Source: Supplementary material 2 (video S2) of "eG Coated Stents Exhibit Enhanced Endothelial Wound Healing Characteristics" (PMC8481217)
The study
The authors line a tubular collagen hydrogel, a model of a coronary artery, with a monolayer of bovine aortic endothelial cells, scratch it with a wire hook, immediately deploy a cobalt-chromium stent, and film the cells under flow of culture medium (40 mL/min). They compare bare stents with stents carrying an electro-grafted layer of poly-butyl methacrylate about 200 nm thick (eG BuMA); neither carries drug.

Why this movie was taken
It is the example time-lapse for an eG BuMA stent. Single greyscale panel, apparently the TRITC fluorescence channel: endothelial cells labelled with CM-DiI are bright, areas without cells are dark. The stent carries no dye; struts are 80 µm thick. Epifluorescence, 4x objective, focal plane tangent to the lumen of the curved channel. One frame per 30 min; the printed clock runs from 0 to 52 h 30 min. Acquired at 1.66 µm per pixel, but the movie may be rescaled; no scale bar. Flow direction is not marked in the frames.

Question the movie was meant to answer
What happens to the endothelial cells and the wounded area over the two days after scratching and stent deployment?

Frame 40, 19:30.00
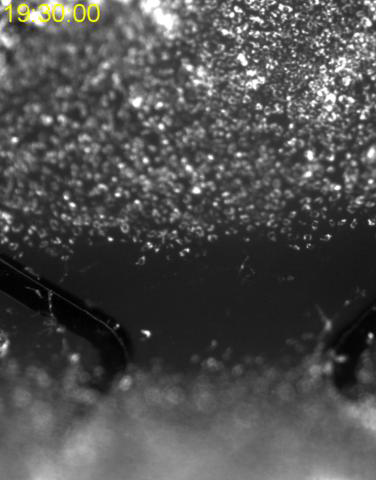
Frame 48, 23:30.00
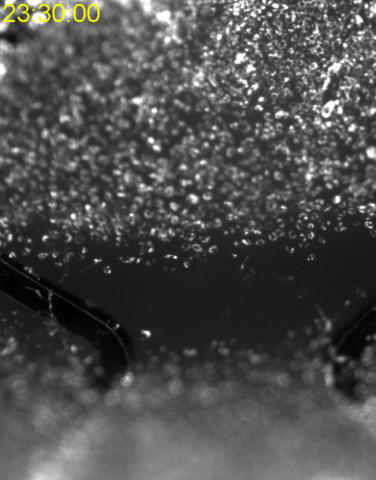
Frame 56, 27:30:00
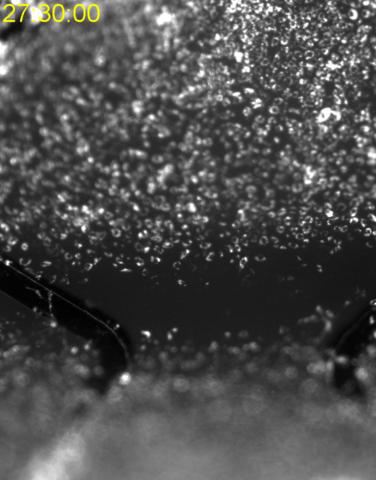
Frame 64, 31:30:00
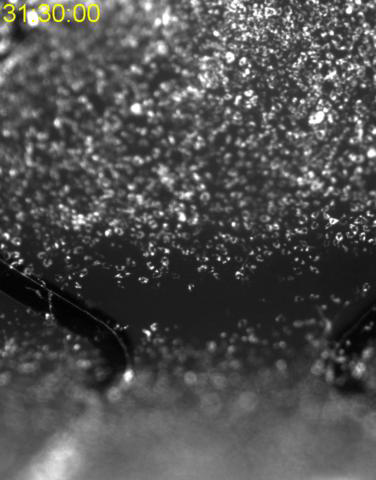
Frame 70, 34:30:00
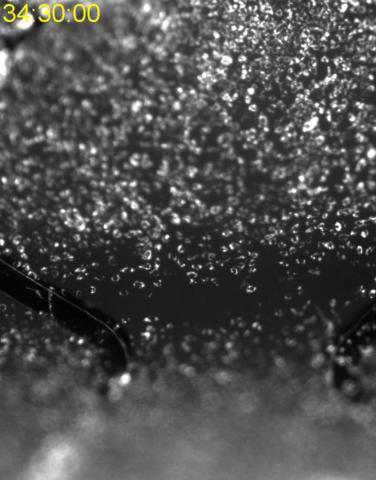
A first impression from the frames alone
A bright straight band forms at the left strut's end, then shortens away from it into a compact mass. Seen: from about 18-20 h an out-of-focus oblique band appears in the opposite bank, in line with the strut's end. It brightens until about 33 h. By 34:30-37:30 its strut-side part fades, leaving a blob that ends the movie farther from the strut. The bright cell at the strut's end lies on the same line, elongates near 33:00 and then becomes compact as the band shortens. The notes treat that cell alone and do not mention the band. Inference: the band could be a cell cord or folded edge of the sheet, anchored at the coated strut and pulled tight, whose anchor failed. If so, the cell's shape cycle would be mechanical recoil and not independent protrusion. Alternatives: cells piled along a hidden limb of the strut, or light reflected from metal.

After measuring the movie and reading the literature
Bright band beside stent strut, probably heaped cells
One blurred bright band beside a stent strut grew and faded over about a day; it is probably a heap of vessel-lining cells along the strut's unfocused second arm, and in no measured frame was it seen joined to the bright cell at the strut's end.

What cannot be tested comes first. The band is out of focus, there is no depth stack or brightfield view of it, its far end leaves the picture, and there is one band and one strut-end cell. Its composition and cause are therefore inferred.

The band is real. Between 18.5 and about 32 h its light above the local bank rises about fourfold, then falls. Two same-sized bank windows without a strut show no such rise, and the strut barely moves. A faint patch is there by about 10-14 h.

The first reader suggested a cord anchored at the strut, pulled tight and released, with the strut-end cell rounding up in recoil. The link is not seen. In 43 of 43 distinct frames from 37 to 80, a stretch between cell and band averages darker than the bank, and no route between them stays above bank level in the frames sampled from 37 to 78. The cell's stretch at 32-33.5 h coincides with a bridge to a rounded neighbour on the strut edge. Whether that is contact or protrusion is unresolved.

Timing does not settle it. One brightness contour retreats about 9 pixels between 29 and 34.5 h, overlapping the cell's shape change; a brighter contour hardly moves then. Both retreat more after about 40 h. The early retreat starts before the cell stretches, which fits recoil poorly, but a dim strand or a fast event between frames remains possible. I give the cord about 8%.

The better reading, about 60%, is cells gathered along the strut's second arm and later thinning. Every bend of this stent leads into a second arm. A dark strip where it could run is present before the band and beside it in all 43 of those frames. The strut-end cell itself crept along the strut edge.

Several results weaken this. The right strut has a bright rim early on, but it is weaker and absent when the left band peaks, so the growing band occurs at 1 of 2 bends. The strip does not lastingly fill in and may be a cell-free gap. The band is steeper than the visible arm. A sheet fold near the strut (about 20%) remains open. Duplicate frames and a late focus change blur late timings.

The paper's text and all seven figures do not mention the band. Gathering of endothelial cells beside obstacles under flow is known. Flow direction is unmarked and no bare-stent time-lapse exists, so nothing follows about flow trapping or the coating.

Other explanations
1. Taut cord or folded edge anchored at the strut, anchor fails, recoil (about 8%). For: the 1.35x edge retreats about 9 px in frames 59-70, overlapping the cell's stretch and rounding (frames 64-70). Against: no link above bank level in 43 of 43 distinct frames 37-80; retreat begins before the cell stretches; the brightest cell-to-band route does not weaken as the cell rounds; most retreat is after frame 80; the stretch coincides with a bridge to a neighbour. A dim, defocused strand and a fast event inside a 30 min interval cannot be excluded.
2. Fold, clump or rolled piece of sheet, not linked to the strut end (about 20%). For: peak about 2x bank; centroid drifts from (85,455) to (47,463), frames 28-96; the right strut lacks a matching event. Against: lies beside the dark strip throughout. Overlaps the best explanation if the fold lies on the limb.
3. Light reflected from metal (about 5%). For: beside metal, out of focus. Against: about fourfold rise then fall with a nearly still strut.
4. Focus or tissue-height change (about 7%). For: focus change at 94-98, slow drift. Against: growth in frames 38-66 is before that and absent from the two strut-free bank windows. May exaggerate late fading.

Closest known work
Nearest, PMC5157135 (passages opened): live imaging of endothelial cells over 100 µm ridges, and cells counted around stent struts in tubing; cells accumulate downstream of ridges in bidirectional flow. Same: gathering beside strut-like obstacles under flow. Differs: flow direction known, individual cells resolved; here flow direction is unmarked and cells in the band are not resolved.
PMC8793281 (passages opened): density varies along strut sides and gaps, including tilted struts, after 24 h. Differs: endpoint, flat chamber.
PMC10113440 (passages opened): cells migrate from bottom to top of Ni-Ti strut sides. Differs: other metal; the passages read describe no heap that disperses.
PMC7105450 (passages opened): model in which cells are trapped downstream of a ridge; it also cites an experiment where cells next to an obstacle move closer and form a denser monolayer.
A search for cord recoil gave no stent case (hits not opened).
Left as new: only one unfocused band on a collagen-tube bank that rises and fades over about a day.

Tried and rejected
Intensity on/flank kymograph: one flank falls in the dark strip, so replaced by a ridge measure normalised to bank median. Edge at 1.2x bank jumps between 53 and 80 px and is not used. My first version said the edge was still until about 39-40 h; that holds at 1.5x but not at 1.35x, and is withdrawn. I also withdrew that the right rim is a matching case and that the groove fills in. Cell tracking at frames 96-102 failed (areas up to 645 px) and is discarded. Band angle at frame 91 (62 degrees, axis ratio 1.2) is too round to use. A correlation of cell shape with band length was not computed: one event, truncated band. No micrometre values, since scaling is uncertain.

